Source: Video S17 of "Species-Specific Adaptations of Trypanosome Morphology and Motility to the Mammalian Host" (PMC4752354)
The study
The authors use high-speed microscopy to compare how four livestock-infecting trypanosome species move in blood from infected animals, in media of different viscosity and among small pillars. Trypanosomes are single-celled parasites whose flagellum is attached along the cell body, so its beating continuously deforms the whole cell. The authors call the resulting moving shape the 'cellular waveform'.

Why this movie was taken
It follows one living Trypanosoma vivax cell, the same cell as in Videos S7 and S8 (strain IL 1392, in a fresh wet film of mouse blood), among blood cells that can act as obstacles. There is one grey-scale panel below a printed heading, with no fluorescent marker. The paper does not identify the large dark-rimmed round object or the thin vertical line. The paper's high-speed videos were recorded at 500 frames per second (2 ms apart); the playback speed of this file is not stated, and no clock or scale bar is visible in the first and last frames.

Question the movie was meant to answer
What do the shape and movement of a swimming T. vivax cell look like over time as it moves among blood cells?

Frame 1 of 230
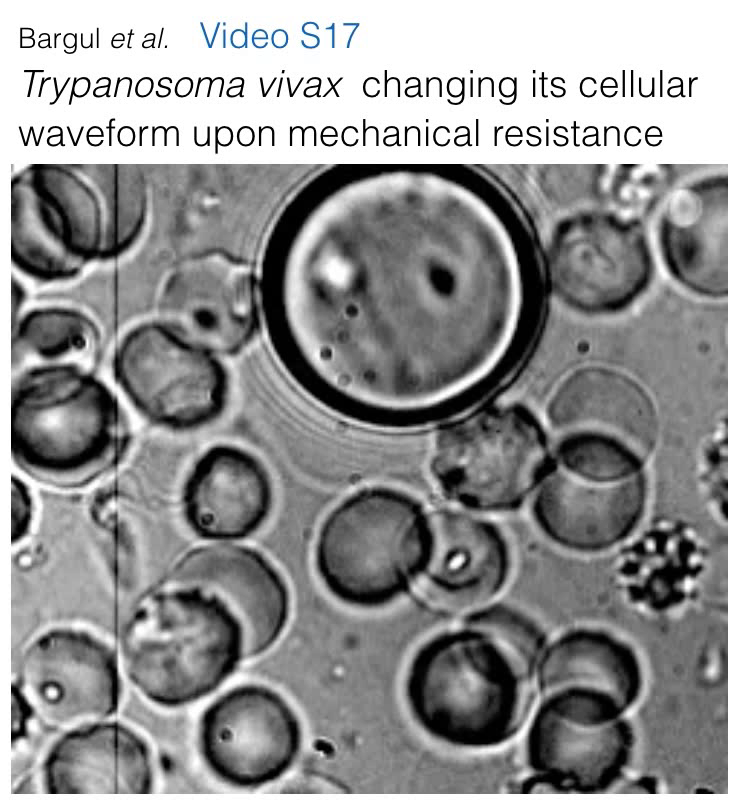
This is a drop of infected mouse blood, in which a swimming Trypanosoma vivax has to find its way between red cells that are far more numerous and about as wide as a third of its own length. In trypanosomes generally, dynein motors bend the axoneme of a flagellum that is stiffened by a paraflagellar rod and fastened along the cell body, so each wave also bends the microtubule-supported body. Waves running from flagellar tip to base pull the cell forward, tip first; waves from base to tip can back it up or turn it. At this scale viscosity dominates and there is no coasting, so contact with a neighbour should immediately alter how the body bends. The movie probes that response.

The red cells here form a loose, uneven maze: many are smooth discs, some overlap, and a few are crenated, with at least one strongly knobbly, probably from changes in the wet film. Open plasma channels remain between them. The swimming parasite is hardly visible yet. A thin curved thread sags across the channel below the large round object, between an upper red cell, a small red cell and a middle red cell, and is probably its flagellar end, with the thicker body out of focus near the upper red cell. The faint, slender body beside the thin line, whose own thread reaches toward the small red cell, lies apart from this channel and is probably a second trypanosome. One still frame cannot establish beating, swimming direction or contact.

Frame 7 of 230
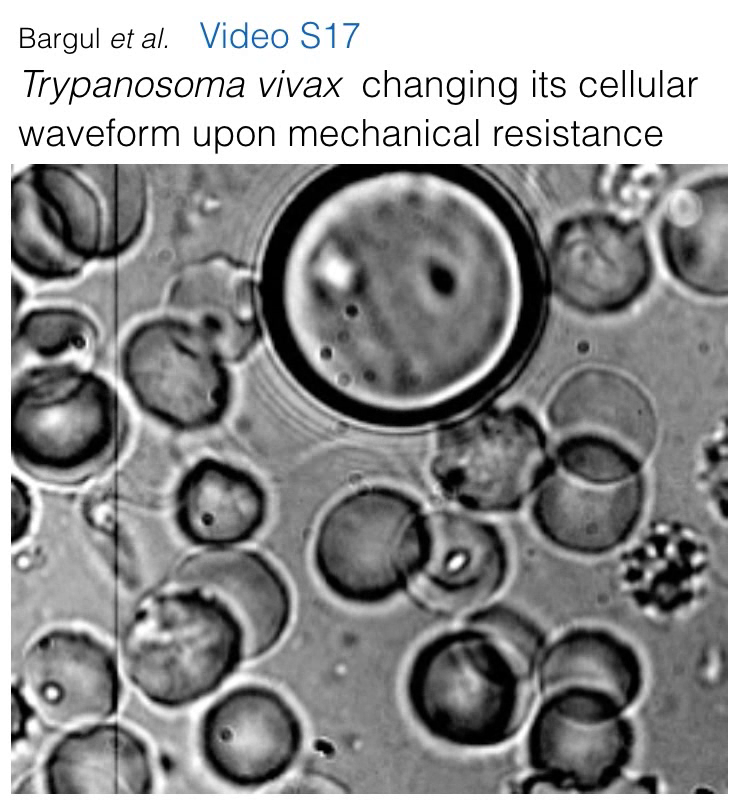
The parasite is beating in the plasma channel, and its bends run back from the far end of the thread toward the upper red cell, near which its body probably lies. The sag in the thread slides from beside the middle red cell to the flank of the small red cell, and an upward arch forms behind it, nearer the middle red cell. If the end reaching the middle red cell is the flagellar tip, this is a tip-to-base wave, the kind that pulls a trypanosome forward. The thread itself makes no clear net advance in so short a time.

The work also shows in the neighbours. The small red cell shifts slightly and changes from rounded to angular, with a peak facing the channel, and the upper red cell bulges slightly toward the large round object, while distant cells hardly move. Such local change suggests forces from the beat, by contact or through dragged plasma, acting on soft spectrin-supported membranes.

The faint body beside the thin line swings only slightly, and its thread, which ends at the small red cell, cannot be followed into the channel. It is better read as a separate trypanosome beating where it lies.

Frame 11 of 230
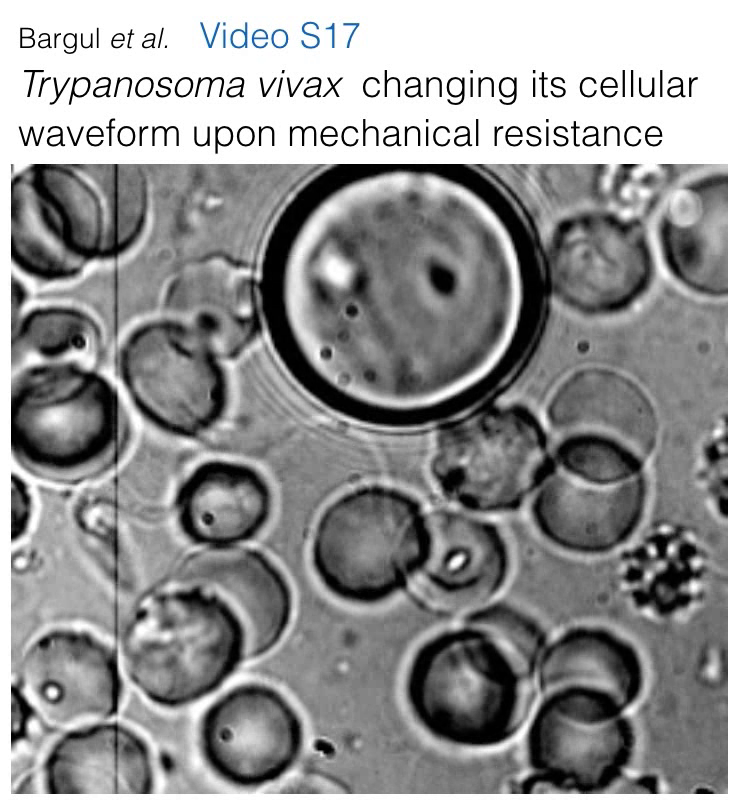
The parasite keeps sending its bend back along the flagellum, and the load on the neighbouring red cells is changing with it. The arch comes closer to the upper red cell and fades, while its far limb appears as a steep thread dropping from below the large round object to the middle red cell. Crest and limb both lie nearer the upper cell's side as time passes, as expected of a wave travelling from the leading end toward the body.

The upper red cell first puckers at its lower edge, then stretches into a teardrop. A faint line runs from the teardrop's point into the arch, so the parasite's body probably lies over or under this cell and tugs its margin where it emerges. The small red cell keeps its peak until late, then flattens and broadens. Probably the moving bend releases one elastic membrane while dragging or pressing on the other; tilting of either cell could contribute.

The probable second trypanosome beside the thin line opens its hooked end into a wider curve without leaving its place, so its own beat may add to the push on the small red cell.

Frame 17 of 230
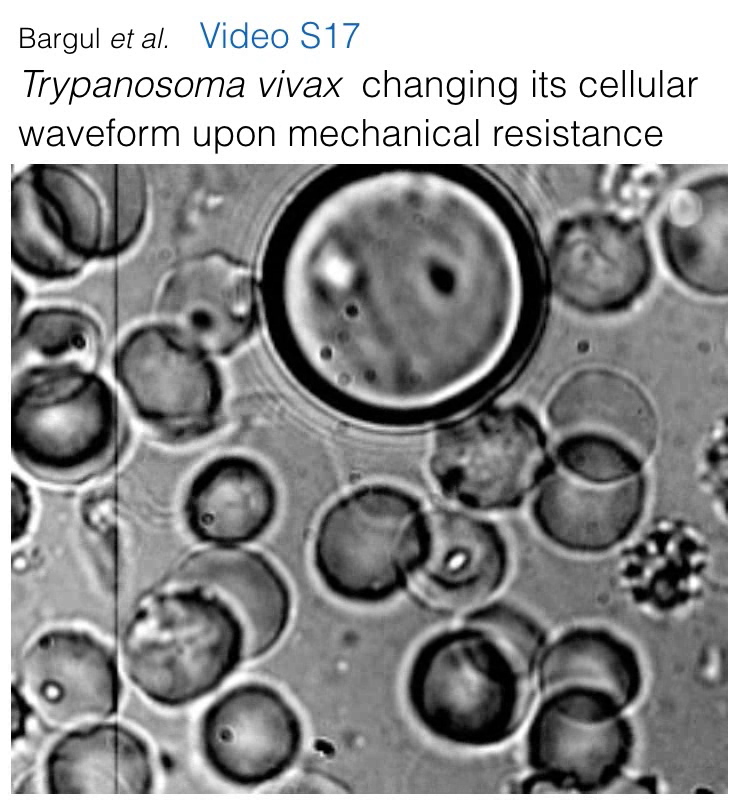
The parasite's bend continues back along its flagellum, and the load on its neighbours has passed into another phase. The far limb of the arch slides along the top of the middle red cell toward the upper red cell by about 3 µm in roughly 10 ms, so the wave still runs from the leading end toward the body.

The upper red cell first loses its teardrop point and rounds off, then abruptly folds along its lower margin as a faint strand reappears beside it, curving toward the large round object. This probably marks tension being released, then the next bend of the body pushing on or under the membrane. The small red cell relaxes from broad to rounder and shifts slightly away from the thin line, showing elastic recovery. Where the thread reaches the middle red cell, the upper part of that cell gains a dark crescent; the flagellar tip probably extends over or under it, but a membrane fold or tilt could explain the crescent.

Beside the thin line, the probable second trypanosome swings back toward upright and its hook narrows, a beat without travel.

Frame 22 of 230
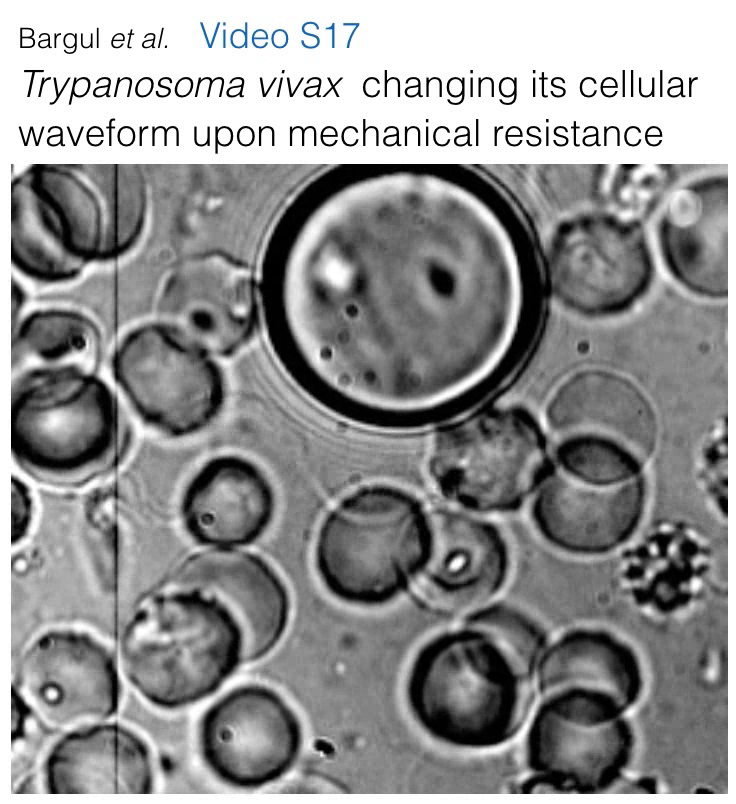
The upper red cell is now being unloaded while the flagellum bears on the middle red cell. The fold along the upper cell's lower margin opens over the interval, leaving a smoother, blunt-angled outline. This recovery is expected of an elastic spectrin-supported membrane once the parasite stops pressing on it.

The straight, oblique limb of the wave sharpens and slides a further 2 µm or so back toward the upper red cell, so the bend is still travelling from the leading end toward the body. Where this limb meets the middle red cell, the dark crescent broadens into a cap whose lower border continues the line of the thread. The flagellar tip therefore probably lies across that cell, over or under it, and presses on it, though tilt or a shadow of the flagellum could look similar. The rest of the middle cell barely changes.

The probable second trypanosome by the thin line stays nearly upright, and the small red cell keeps its rounded form. Nothing in this interval shows net swimming; one wave is passing along a cell whose body is still out of sight.

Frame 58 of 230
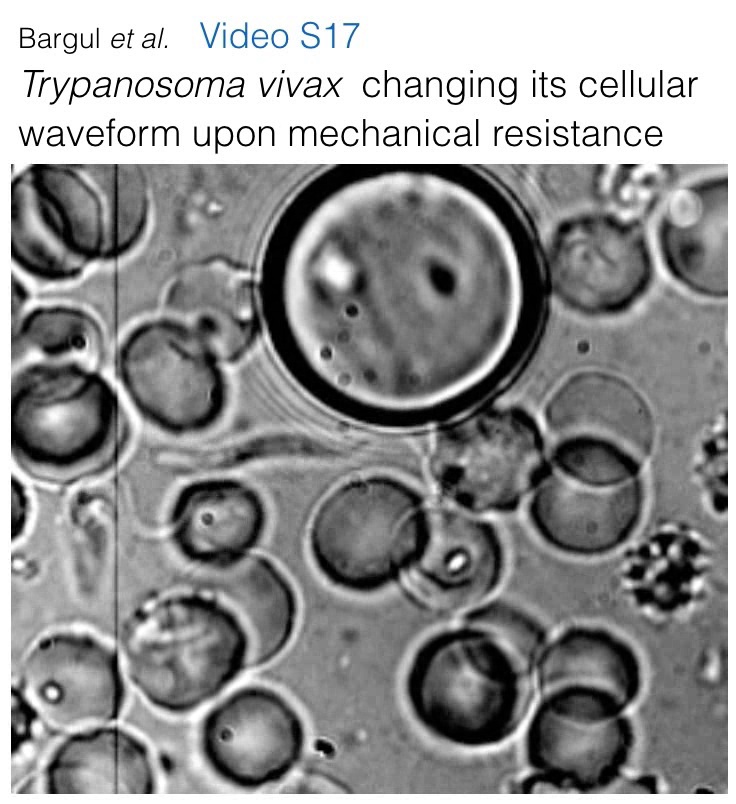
The parasite's main body has now come into clear view, and it is driving bends along its length while wedged between the upper red cell, the small red cell and the large round object. It first appears as a blurred streak below the large object and then sharpens, so it has probably risen or sunk into focus after passing the upper red cell. Successive crests and troughs travel from its tapered end near the large object toward its blunter opposite end near the thin line. If the tapered end carries the flagellar tip, these are tip-to-base waves, the forward-swimming mode, but the body makes little headway while they pass, consistent with confinement or snagging.

The middle red cell loses its dark cap as the thread leaves it and rounds up, supporting elastic release after earlier loading. The small red cell has been displaced away from the channel, and its nearest edge becomes angular as a trough passes, probably under direct or plasma-borne pressure.

The probable second trypanosome stays beside the thin line, its thread bending back and forth and now curving boldly to the small red cell, with no visible connection to the body in the channel.

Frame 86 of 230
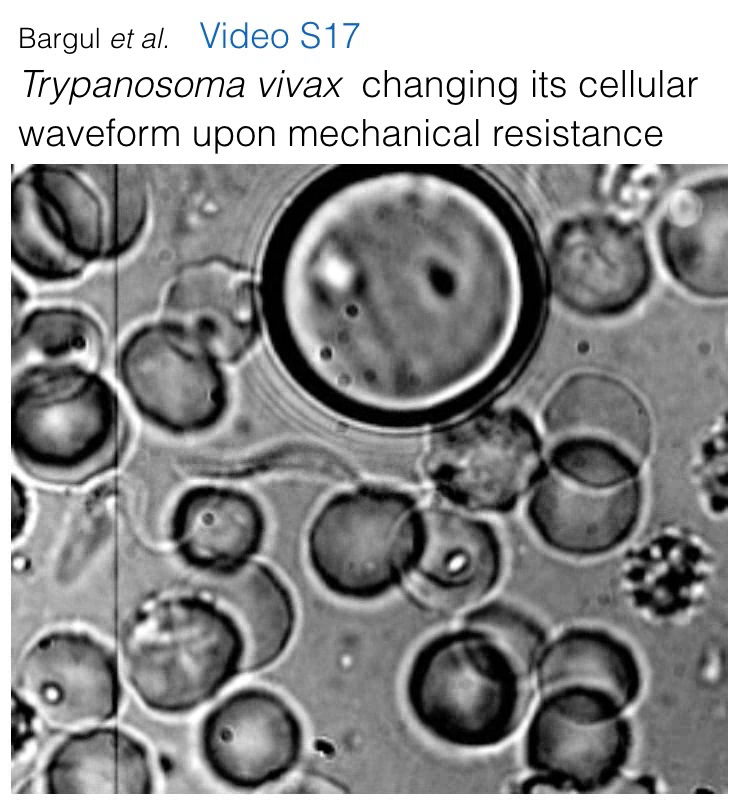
The main parasite is still sending bends along its body, and its tapered end now pushes against the middle red cell. That cell's upper margin is dented where the tapered end meets it, rounds out as this end lifts toward the neighbouring knobbly cell, then flattens when it returns. Repeated deformation at the meeting point favours direct contact, followed by elastic recovery of the membrane.

A trough appears to start at this tapered end, pass mid-body and settle over the small red cell, whose facing edge flattens. This supports waves running from the presumed flagellar tip toward the base, and shows different parts of the body loading different obstacles in turn. The parasite ends only slightly nearer the middle red cell, so most of its beating still yields little travel.

The faint form beside the thin line swings to oblique and its strand steepens while it stays in place, as expected of a second trypanosome beating with its own flagellum.

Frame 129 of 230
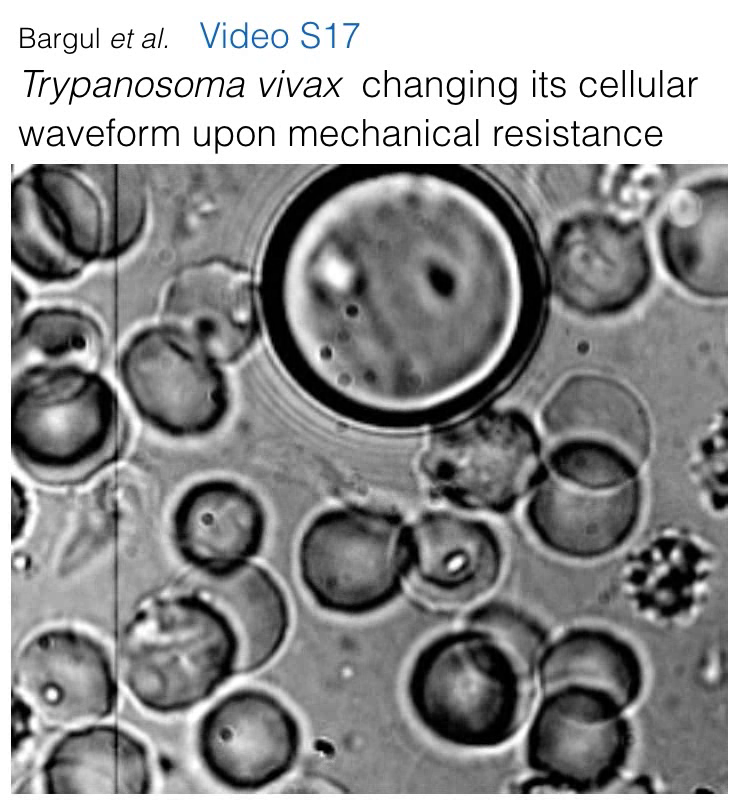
The parasite is now converting its beating into travel, threading tapered end first into the tight gap between the middle red cell and the knobbly one. Its trailing end has left the small red cell's flank, a net advance of a little under one red-cell width, about 6 µm in some 70 ms. Troughs begin near the middle red cell and pass back toward the trailing end, so the cell moves against its waves, as tip-to-base propulsion should drive it. This strengthens the view that the tapered end carries the flagellar tip.

The obstacle yields rather than stopping it. The middle red cell's upper margin is pressed in, rounds out and is pressed in again once per beat, with three indentations roughly 32 ms apart, so the membrane keeps time with the flagellum. That cell is also displaced away from the channel, and its overlap with its neighbour becomes a narrow, dark junction. The small red cell, now unloaded, has rounded up. The body fades late on, probably tilting or leaving focus.

The faint form beside the thin line stays behind, still swinging, supporting a separate cell.

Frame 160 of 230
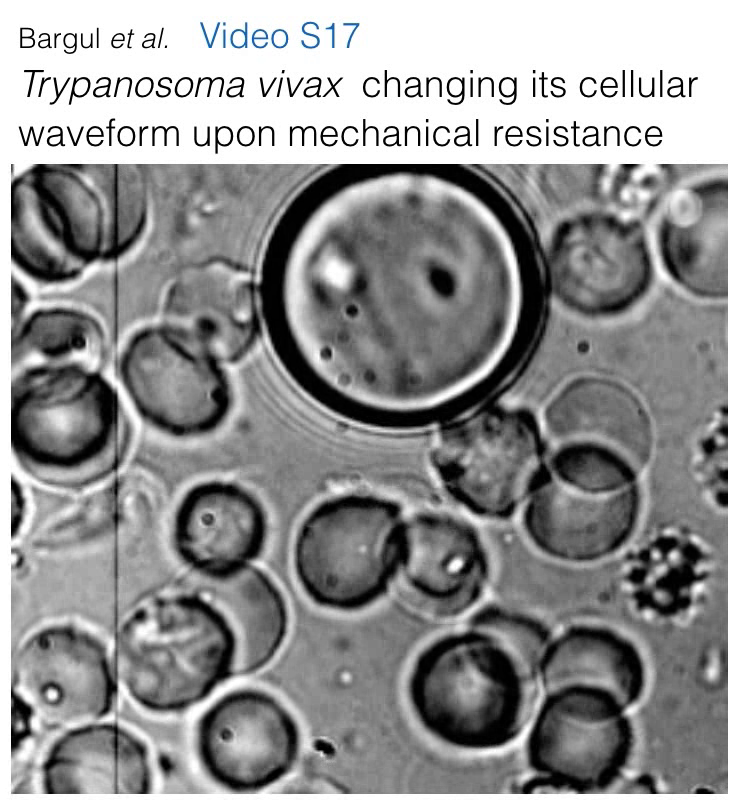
The parasite pushes farther into the gap, with its leading part now beyond the neck between the knobbly red cell and the middle red cell's partner. Thin line segments cross that partner, and a thread in the pocket beyond slides back toward the neck, probably the flagellar end emerging over or under the partner and carrying another tip-to-base wave. The trailing end draws up onto the middle red cell's upper margin, advancing roughly half a red-cell width.

The waveform changes with position: the body arches over the middle red cell early on, then its trailing part lifts as a short, nearly straight finger and swings down flat. The neck probably restrains the body's middle, so bends reach the back as a swing of the stiff, microtubule-supported end. This end is blunt, as the posterior of *T. vivax* is known to be, supporting tip-first travel.

The neck yields in time with the beat. The knobbly cell's near edge is pushed away, comes back and is pushed away again, by about 1.5 µm, turning angular as it is loaded, while the partner's facing side flattens under the passing body, suggesting direct pressure. The middle red cell stays displaced. The faint form stays by the thin line, still swinging.

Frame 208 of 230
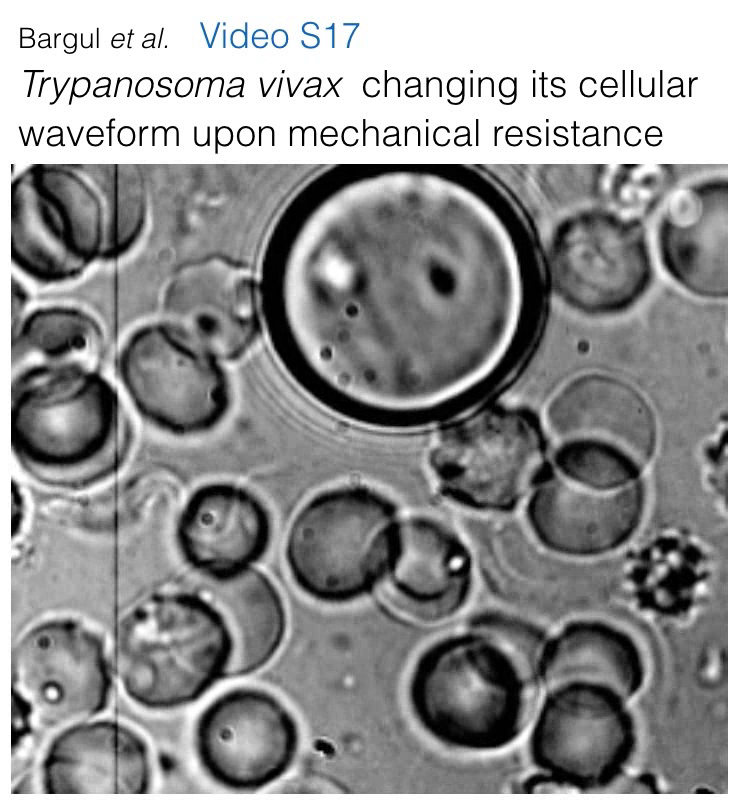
The parasite has brought much of its body through the neck into the plasma pocket beyond, where its leading end beats in broad sweeps. In each beat the flagellar end swings out toward the strongly knobbly cell, and a curved limb then travels back across the pocket to lie beside the middle cell's partner. This sequence is seen twice with nearly the same path, about 38 ms apart, so the swings toward the lower red-cell cluster and back are the beat itself; a lasting turn is not shown. The limb's return toward the neck each time supports tip-to-base waves. The arches are broader than in the channel, probably because the waveform has more room here.

The overlapped red cell above the pocket is flattened and drawn to a blunt point as the arch presses under it, then rounds up once the body swings away. The partner's side, indented each time the parasite passes, also recovers, and the middle cell, now unloaded, is rounder but remains shifted from its earlier place: these membranes deform elastically, but the cells do not all return. The faint form by the thin line still stays behind.

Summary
The swimming *T. vivax* uses its attached flagellum, known from other work to be dynein-driven, to send bends along its body from tip to base. Each bend pushes on plasma and red cells, and their resistance reshapes the next. The file gives no clock, but the authors' companion videos of the same cell and passage include one; matched to it, each file frame is worth about 1.7 ms. The swimming lasts to frame 208, about 0.35 s; the remaining frames hold the last image. Some frames are repeated and others skipped.

In frames 1–22 only the flagellar end is distinct, already carrying waves back toward the body, while red cells at the channel's entrance buckle and recover. By frame 58 the body is clear, with little headway. By frame 86 its tapered end repeatedly dents the middle red cell. By frame 129 it has advanced just under one red-cell width, tapered end leading. By frame 160 it is squeezing through a neck between red cells, rocking the knobbly one with each beat, and by frame 208 its leading end sweeps the pocket beyond. The red cells regain their outlines, but the middle one stays displaced.

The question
The movie answers this partly. The body is a slender, travelling wave whose form depends on its surroundings. Wedged in the channel, it carries successive shallow crests and troughs with little progress (around frame 58). Pressing on the middle red cell, it dents that membrane once per beat (frames 69–131) and begins to travel. In the neck, its blunt rear is reduced to a stiff swinging finger (to frame 160). In the open pocket, its leading end makes broad arches that repeat with each beat (to frame 208); no lasting turn is seen.

Waves run opposite to travel throughout, so this is tip-first, tip-to-base swimming, without a visible beat reversal. In *T. brucei*, by contrast, close-set obstacles made about half the swimmers reverse their beat and back up [PMC3499580]. The flagellar tip is rarely distinct, rotation and depth are unresolved, and there is no unobstructed stretch for comparison.

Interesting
1. The beat seems to slow as the cell enters the neck. Dents in the middle red cell come 19–20 frames apart at first (frames 73–131), then 22–23 apart (to frame 176), or roughly 31 falling to 26 beats per second on the companion clock. Mechanical load is a likely cause, but a spontaneous change is possible. I am fairly confident of the lengthening and less of the absolute rates. Tracking body curvature on the original timestamps, in open plasma and in gaps of set width, would test it.

2. The parasite visibly deforms red cells, whereas *T. brucei* was reported to displace them without deforming them [PMC3499580]. The repeated dents and recoveries make tilt alone unlikely, though it may contribute. The sudden kymograph step near frame 157 is not a cell snapping through: frames are skipped there while the partner's edge slides under the sampled line. Red cells of known, altered stiffness would show how much force the beat applies.

3. The faint form by the thin line is probably a second trypanosome. Its thread, which ends at the small red cell, swings about every 23–24 frames, yet it never leaves. It may be held by the glass or by that red cell; in infected sheep, *T. vivax* adheres to red cells most often by its free flagellum [PMC4884851]. Focal stacks with a membrane stain would identify it, and a non-adhesive coating would separate the two kinds of attachment.

